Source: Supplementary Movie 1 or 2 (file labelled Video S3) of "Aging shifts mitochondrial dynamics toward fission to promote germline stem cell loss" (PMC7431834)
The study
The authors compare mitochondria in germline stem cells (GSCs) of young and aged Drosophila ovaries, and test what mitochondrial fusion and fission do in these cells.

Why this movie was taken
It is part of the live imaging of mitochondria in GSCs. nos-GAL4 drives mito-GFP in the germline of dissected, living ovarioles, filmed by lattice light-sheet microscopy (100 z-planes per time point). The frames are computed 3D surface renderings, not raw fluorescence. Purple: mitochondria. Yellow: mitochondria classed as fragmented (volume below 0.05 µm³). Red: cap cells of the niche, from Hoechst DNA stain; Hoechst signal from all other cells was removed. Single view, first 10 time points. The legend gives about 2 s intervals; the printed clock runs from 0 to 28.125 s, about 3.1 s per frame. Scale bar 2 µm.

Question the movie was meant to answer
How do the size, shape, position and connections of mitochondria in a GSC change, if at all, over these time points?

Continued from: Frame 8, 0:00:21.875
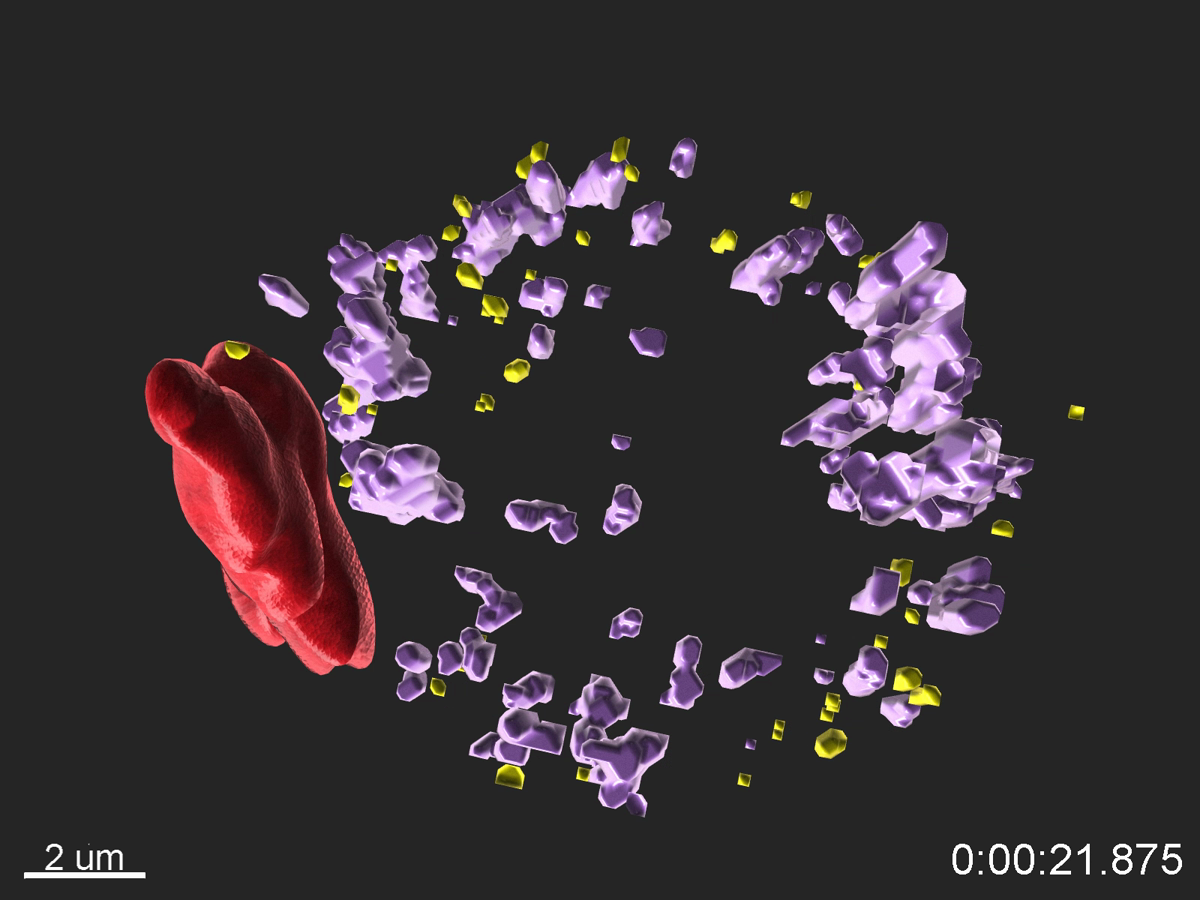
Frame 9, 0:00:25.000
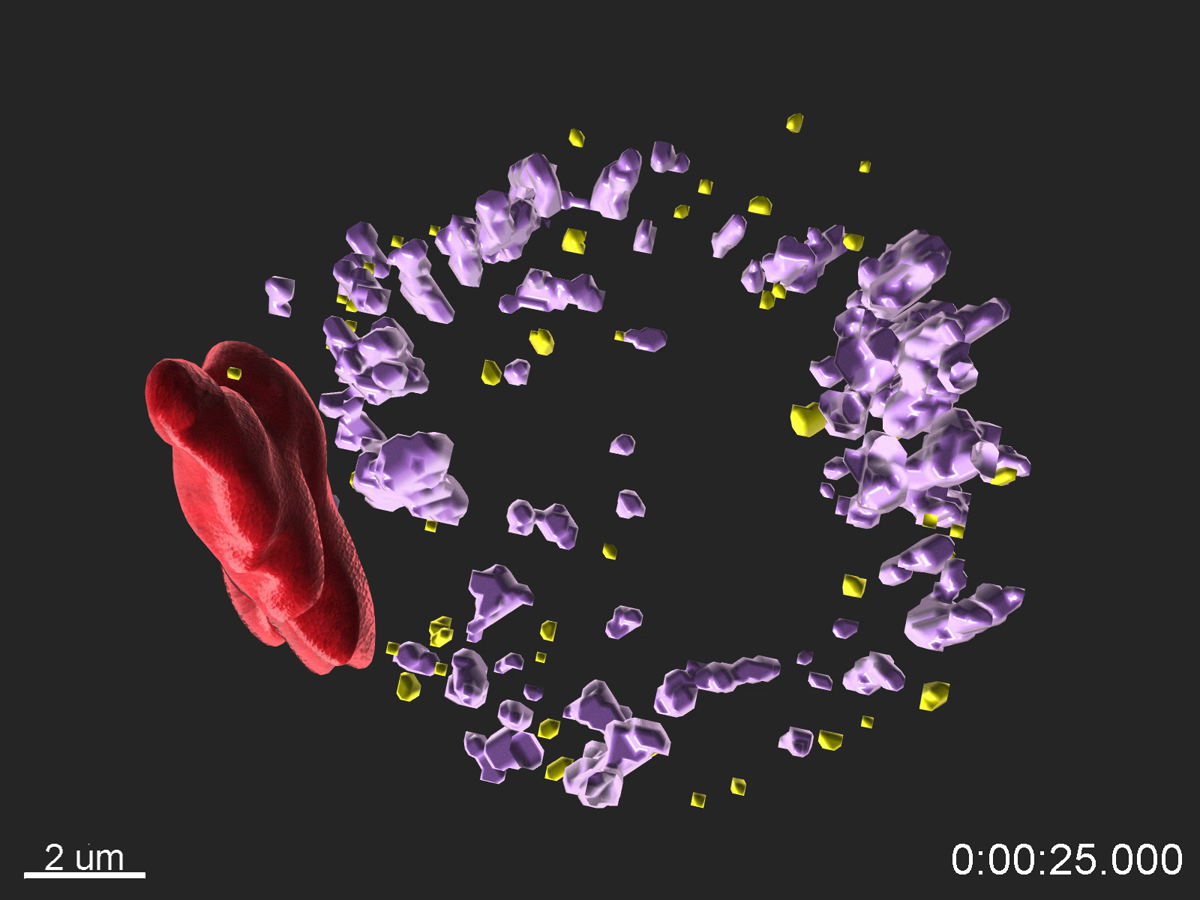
The GSC joins mitochondria in some places and separates them in others, keeping its overall shell. The clearest fission candidate is opposite the niche, where the rod that had reached the cluster, nearly 2 µm long, is replaced by a rounded body with a fragment beside it, near the rod's former inner tip. Drp1 could cut there, but contacts in this area have broken and rejoined before, so a faint bridge or a turn in depth remains likely.

The best fusion candidates lie elsewhere. Along the flank, a two-lobed body and its neighbour now form one chain about 2 µm long, closing a gap of roughly 0.3 µm. On the niche side of the interior, separate bodies likewise become one of about 1.7 µm. Neither is shown to share contents.

The two-lobed body that extended toward the cell's middle thins to a narrow neck between its lobes but stays continuous, about 1.3 µm long. A neck can precede Drp1 fission, though this mitochondrion has thinned and thickened before. The nearby speck regrows in place. Visible fragments stay near 40, so neither process visibly dominates.

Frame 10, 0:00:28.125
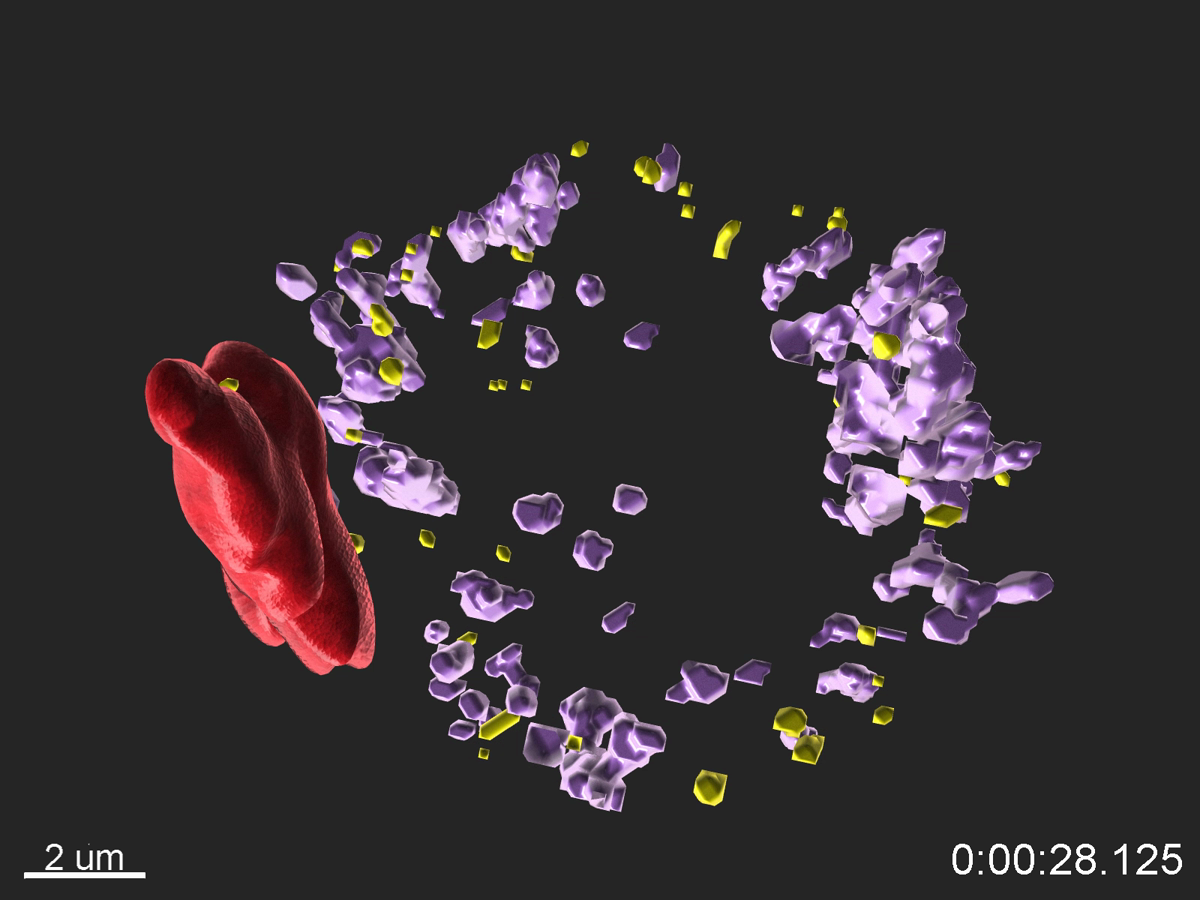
The GSC ends the half minute with its mitochondria in the same territories and with another round of changed contacts. Both fusion candidates from last time fail: the 2 µm chain along the flank is again two bodies across a gap, and the 1.7 µm body on the niche side of the interior is separate pieces. The fission candidate opposite the niche also weakens. Its fragment is no longer visible beside the cluster, and the rounded body is no longer distinct from the broad mass there.

The necked mitochondrion gives a new division candidate. Two bodies, about 0.9 and 0.7 µm long, now lie near its place with a gap of about 0.35 µm, the second displaced toward the cell's middle. The neck may have been cut and the halves moved apart; alternatively the pair has compacted and the small fragment seen beyond it has come up to larger size. No later frame decides.

Below the cluster, neighbouring rods form one branched body almost 3 µm across, also untested. On the opposite flank, a short rod enters the fragment class in place with no visible break, so this class change need not mean fission. Visible fragments remain near 40. Over 28 s, then, local shape and apparent connections fluctuate around a stable layout; balanced fusion and fission may contribute, but are not resolved.

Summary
A germline stem cell (GSC) is held by cap cells, whose signals keep it undifferentiated. Its mitochondria can be remodelled by Marf- and Opa1-dependent fusion and Drp1-dependent fission. Throughout 0-28.125 s, this GSC, probably from the 8-week-old fly, keeps a discontinuous mitochondrial shell around a sparse centre, probably the nucleus, with its largest cluster opposite the niche.

Within that layout, contacts change in every interval. A niche-facing rod splits at 6.25 s, touches again at 9.375 s, and lies near two separated bodies at 28.125 s. A flank chain becomes a row of fragments at 9.375 s that is largely gone by 12.5 s. A bent rod breaks at 9.375 s and is continuous at 12.5 s. A branched body forms at 15.625 s and separates by 18.75 s. Joins along the flank and in the niche-facing interior appear at 25 s and are lost at 28.125 s. Visible fragments dip below 30 early, approach 50 at 18.75 s, and otherwise stay between about 33 and 40. The cell therefore shows no sustained fragmentation or networking. Balanced fission and fusion could contribute, but so could sliding tubules and unstable surface thresholding.

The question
The movie answers partly. Position is clearest: the GSC's main mitochondrial territories persist, without obvious bulk relocation, although individual bodies shift, vanish or reappear. Measured size, shape and apparent connections change at every step. Mitochondrial outlines overlap by 57% after one 3.1 s step and still by 38% after 28 s, so much of the change is reversible or measurement fluctuation, over a slower real drift. Only about a fifth of fragments have a fragment in the same place one step later, so most disappear, join a larger surface or move by about their own width. Specks smaller than many fragments sometimes stay in the larger class, so class changes alone do not show fission. Most splits and joins soon reverse; the two bodies and the branched body at 28.125 s have no later test. No single fission or fusion is established, because rendered surfaces show neither membrane continuity nor shared contents.

The companion movie that is probably the young cell (Video S1) shows 10-19 fragments and about 80 µm² of visible mitochondria, against 28-43 and 31-36 µm² here. That direction fits the same group's report of fragmented mitochondria accumulating in aged GSCs (PMC9714352), but one cell each, with unknown thresholds and an inferred age, cannot show an effect of ageing.

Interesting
1. The largest joined cluster stays opposite the niche, yet the visible mitochondrial area facing the niche and facing away is nearly equal, about a third each at every time point. The asymmetry is thus in clustering, not amount. Whether it biases what the future differentiating daughter inherits is speculative. Following marked mitochondria through GSC division, with spindle and fusome labelled, would test it.

2. One mitochondrion near the cell's middle stays within about 0.3 µm at all ten time points, while its length varies from about 0.6 to 0.9 µm and it enters the fragment class once, at 6.25 s. It may be tethered, perhaps near the nuclear envelope. I am confident of the persistence, not of the tether. A nuclear-envelope marker, then microtubule or actin disruption, would test this.

3. Small mito-GFP surfaces overlie the cap cells at 0 and 6.25 s, and one, probably the same, lies at or over their edge from 18.75 to 28.125 s. They could lie in GSC projections, which a subset of GSCs extend into the niche (PMC6688100), in a neighbouring GSC, or simply in front of the cap cells in this single view. Confidence is low. A germline membrane marker with depth views, and driver-free controls, would distinguish these.

